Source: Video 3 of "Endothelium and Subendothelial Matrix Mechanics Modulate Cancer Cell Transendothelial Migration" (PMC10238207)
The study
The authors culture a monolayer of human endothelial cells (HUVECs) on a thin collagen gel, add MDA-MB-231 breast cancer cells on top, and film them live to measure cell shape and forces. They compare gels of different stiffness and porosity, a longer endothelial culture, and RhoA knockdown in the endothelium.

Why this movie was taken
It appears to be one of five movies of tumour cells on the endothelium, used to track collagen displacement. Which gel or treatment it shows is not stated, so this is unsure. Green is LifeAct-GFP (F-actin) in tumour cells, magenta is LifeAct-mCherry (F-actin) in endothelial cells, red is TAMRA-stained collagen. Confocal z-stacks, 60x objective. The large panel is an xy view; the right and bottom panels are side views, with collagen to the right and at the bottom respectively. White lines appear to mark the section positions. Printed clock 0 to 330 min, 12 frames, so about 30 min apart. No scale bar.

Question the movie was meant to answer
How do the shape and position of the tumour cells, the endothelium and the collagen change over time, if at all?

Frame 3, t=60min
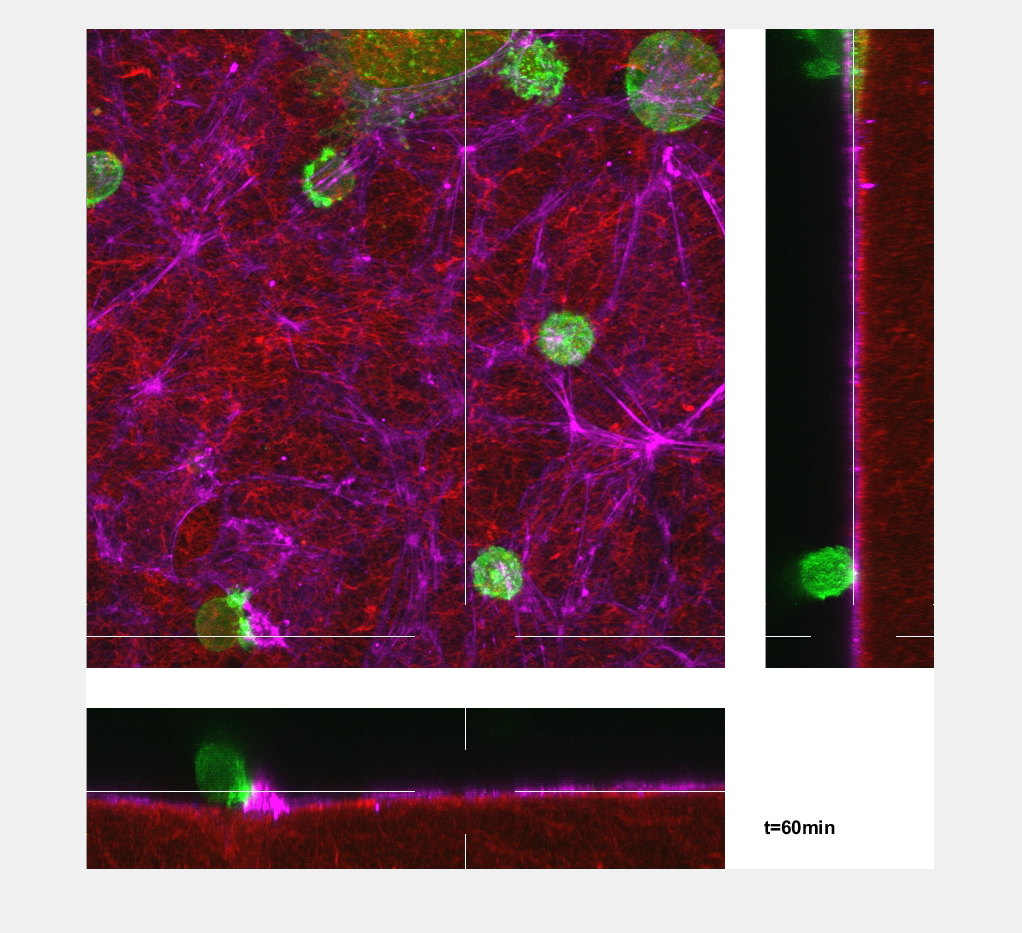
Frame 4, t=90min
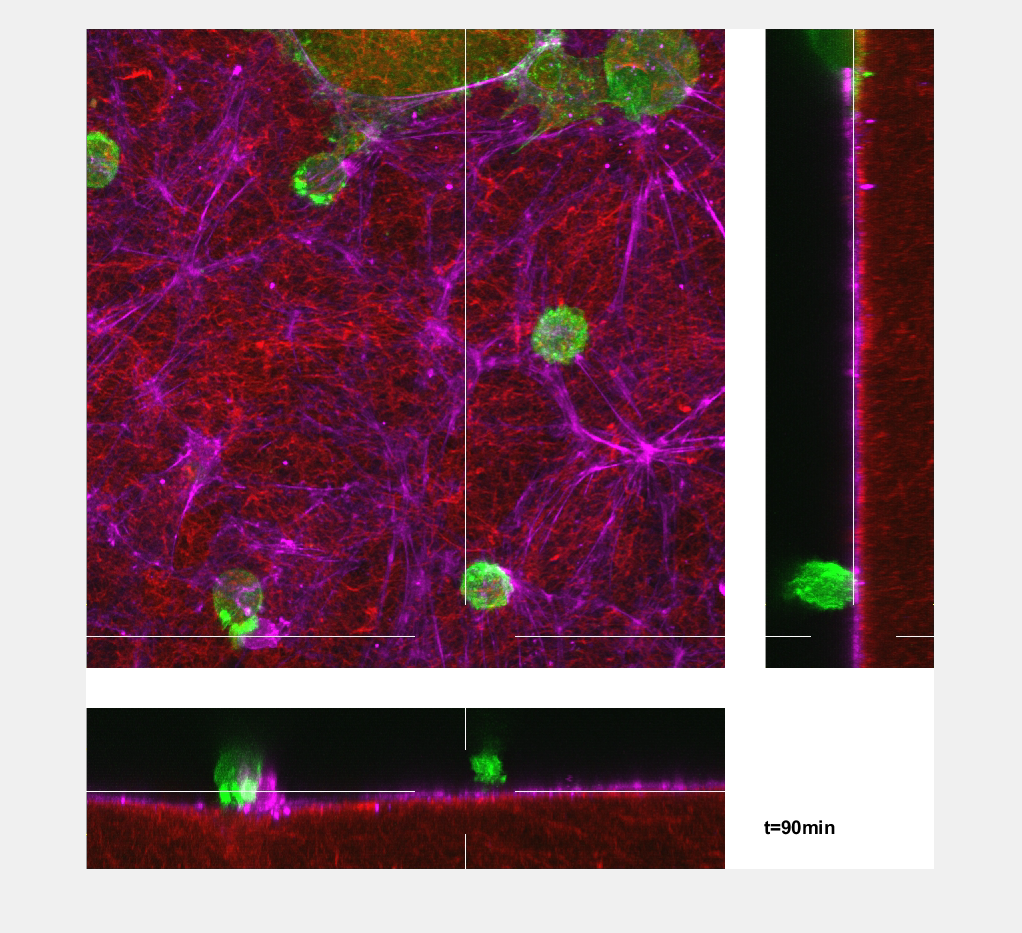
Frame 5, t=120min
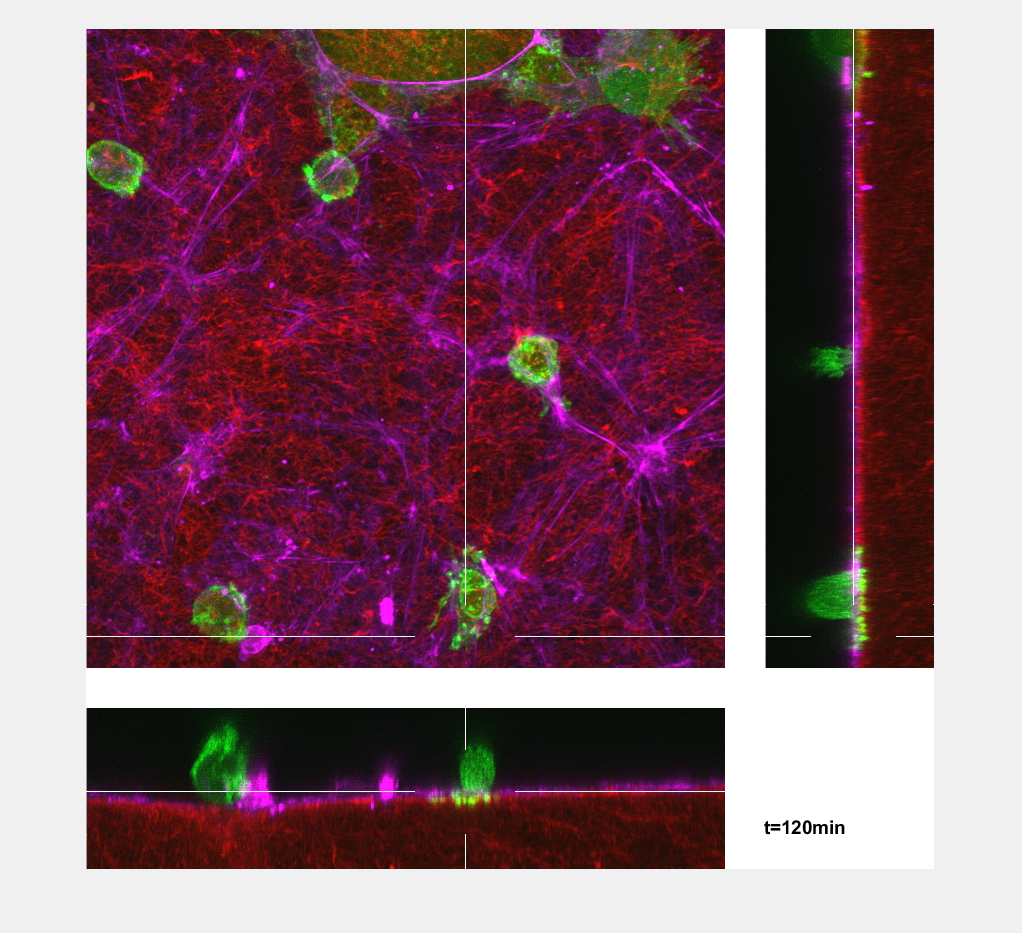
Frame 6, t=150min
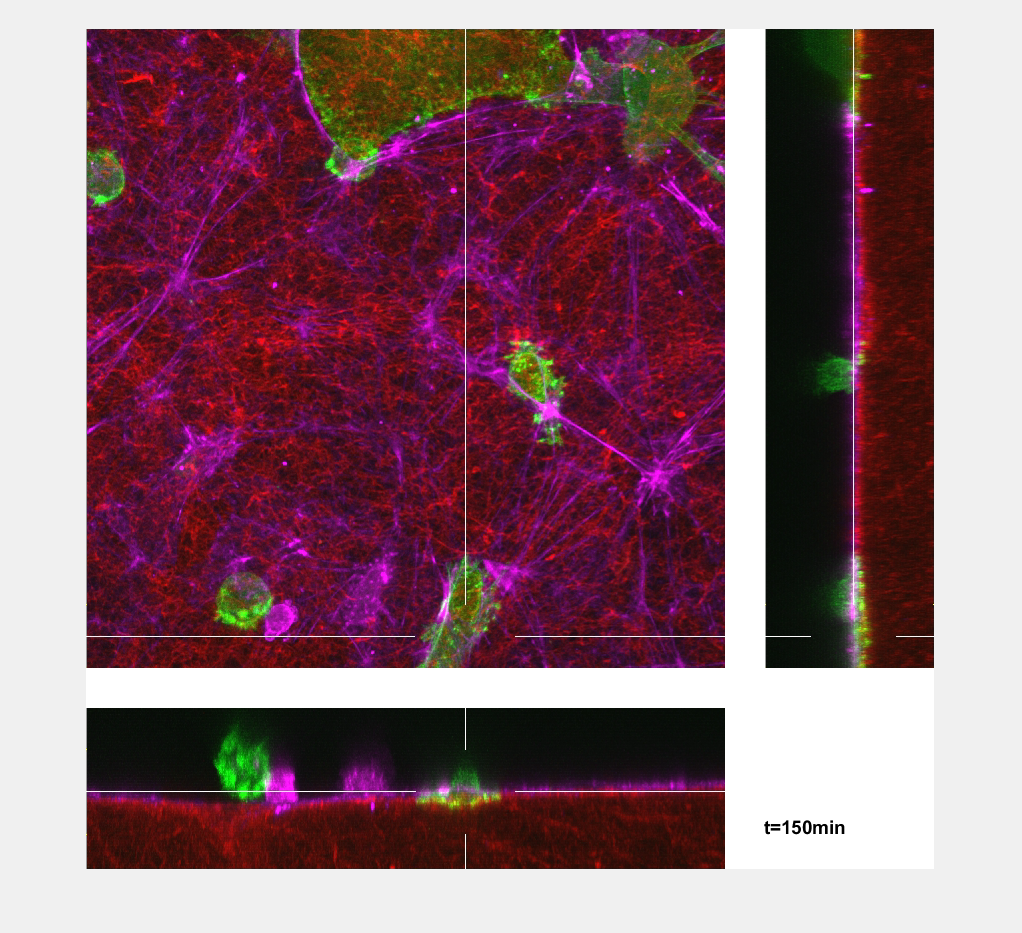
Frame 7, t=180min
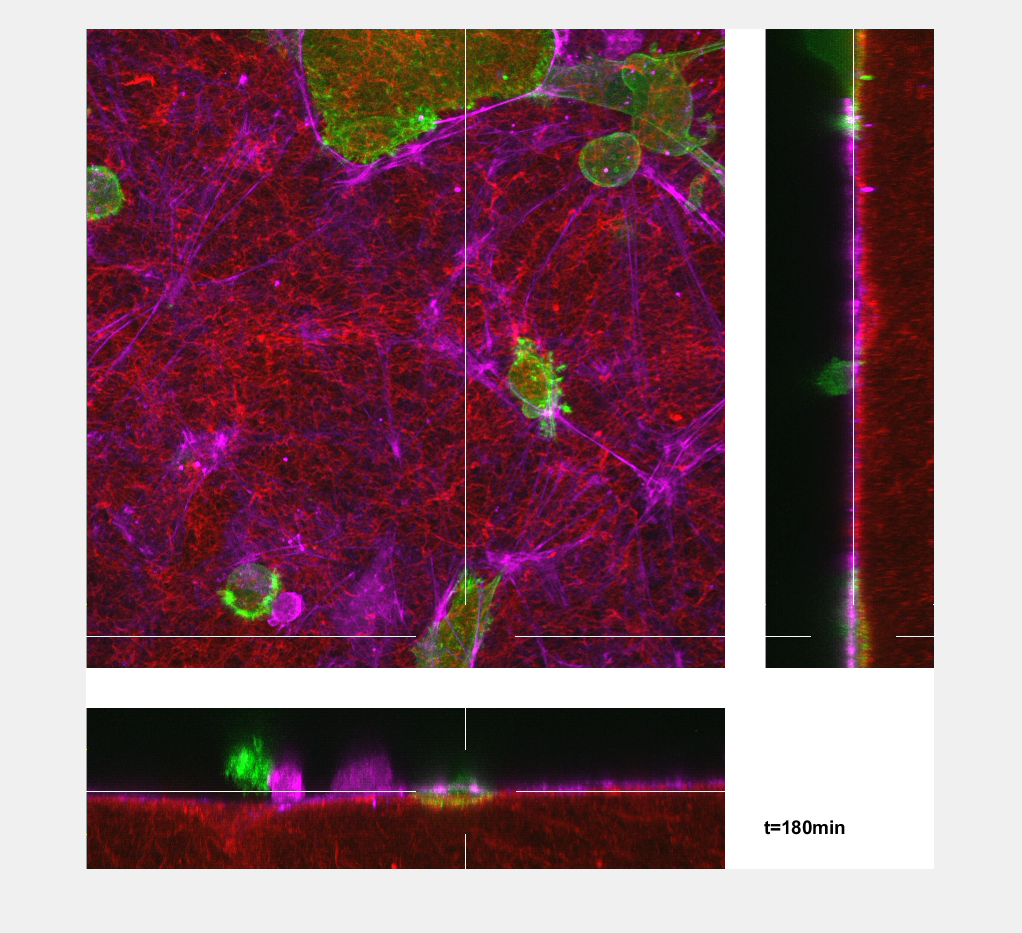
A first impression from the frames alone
Possible nearly complete crossing filmed at an existing rim: a foot first, then the round body disappears. Seen: this tumour cell is round and separate from 0 to 60 min. At about 90-120 min LifeAct spreads from it toward the opening through a narrow neck while the body stays round. At 150 min only a ruffled remnant remains at the rim, the HUVEC strand between the two tumour areas is gone, and the joined spread area is larger. By 180 min no separate body is left. Inference: the body may have emptied through its own foot beneath the HUVEC edge in about 60-90 min. The abrupt widening at 150 min could then be partly this cell's arrival and not only recoil of a strand. It would be the most complete crossing in the movie, since the lower and central cells stall. Alternatives are spreading over the rim, fusion with the large cell, or detachment.

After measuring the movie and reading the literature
Second cancer cell may enter a neighbour's gap
In one event, a round breast cancer cell beside a gap in the blood-vessel lining flattened into that gap, and the "foot" seen before it moved in probably belonged to the larger neighbouring cancer cell that was already there.

This is one event, and the decisive tests cannot be run: no side section cuts the original round body, the tumour cells share one colour, nuclei are unlabelled and frames are 30 min apart.

The first reader saw a small round tumour cell extend a foot to an opening and then empty through it. The round cell, the neck and the disappearance are real. The foot is probably the neighbour's. At 30-60 min the large upper cell spreads, and its fringed lamella reaches the round cell by 60 min. The round cell shows only a bright lobe on that side, so a contribution from it later cannot be excluded. At 90 min a second endothelial hole appears over the lamella beside the round cell; at 120 min it is a triangle, separated from the main opening by a strand; at 150 min the strand is gone.

Strand loss, more than arrival of the round cell, explains the widening. The main endothelium-free area goes from 8304 px plus small side holes to 21889 px while tumour area grows 6%, and endothelial signal in the strand band falls to background. The round cell is still compact.

By 180 min there is a flat oval in that corner, then a strip with a seam, and at 300-330 min a spindle separated by a dark cleft. So fusion is unlikely. The endothelial rim moves back over the spindle as the free area falls to 12918 px. In the side section through the strip's far end, endothelial actin is raised and LifeAct continues on the collagen side, but LifeAct also lies above the endothelial line. Total tumour area shows no lasting gain (24292 px at 120 min, 24493 px at 330 min). Full passage is therefore not shown.

My reading, at about 60%, is follower entry: one cell opens the endothelium and a second uses the opening. It was seen once here and in 0 clear cases in four other tumour movies; in Video 6 the resolvable neighbour has its own foot. Foot-first crossing is ordinary: all four show it in at least one cell, and the paper describes it. Gap closure is in a supplementary caption. Supplementary images S15, S16, S18 and S20 were not opened.

The nearest paper I opened, PMC4183660, shows MDA-MB-231 clearing HUVECs and spreading into the monolayer; second-wave neutrophils cross near first-wave sites in PMC10407253. Only the two-cell order in one opening is left as new. It is a modest lead: test whether crossings cluster beyond chance.

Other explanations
1. First reader's version, own foot then emptying under the HUVEC edge: about 20%. For: the paper's general mode; bright lobe at 60 min; hole beside the cell. Against: lamella continuous with and advancing from the large cell.
2. Spreading over the rim or on the neighbour, not at matrix level: about 15%. For: LifeAct above the endothelial line at x=464, no lasting gain in tumour area. Against: sharp spindle in the low plane, collagen-side LifeAct, endothelial rim over it.
3. Detachment, the strip being a fold of the large cell or another cell: about 4%. Against: oval in the same corner 30 min later, then a distinct spindle.
4. Fusion: about 1%. Against: seam, then cleft.
Separate question, the widening at 150 min: strand loss over an already spread sheet, about 85%, because tumour area rose only 6% and the round cell was still compact. Whether the strand snapped, detached or was pulled is untested.

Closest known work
Nearest: PMC4183660 (opened, passages): MDA-MB-231 displace HUVECs, clear a space and spread into the monolayer; same kind of opening. Left as new: only the order of two cells sharing one opening, in one event. PMC10238207 (source; opened, passages): same assay, protrusion-first crossing of single cells, gap closure. PMC10407253 (opened, passages): second-wave neutrophils adhere and cross near first-wave sites; other cell type, through endothelial filopodia and adhesion. PMC2627905 (review; opened, passages): tumour cells damage endothelium irreversibly; here the gap partly closes. PMC8495265 (abstract only): tumour clusters extravasate as multicellular units in zebrafish. PMC6433661 (abstract only): intercalation and transmigration in brain endothelium.

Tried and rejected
Own foot as main source of the neck: disfavoured, not excluded. Widening caused by arrival of this cell: disfavoured by areas and band profiles. Fusion: rejected by the late cleft. Bleaching or frame fault: rejected. Volume balance: not possible; the area proxy showed no lasting gain. Side view at x=464: far tip only, LifeAct on both sides of the endothelial line. Follower search in other movies: 0 clear cases of 4 movies. Six literature searches found no direct match; absence is not proven.

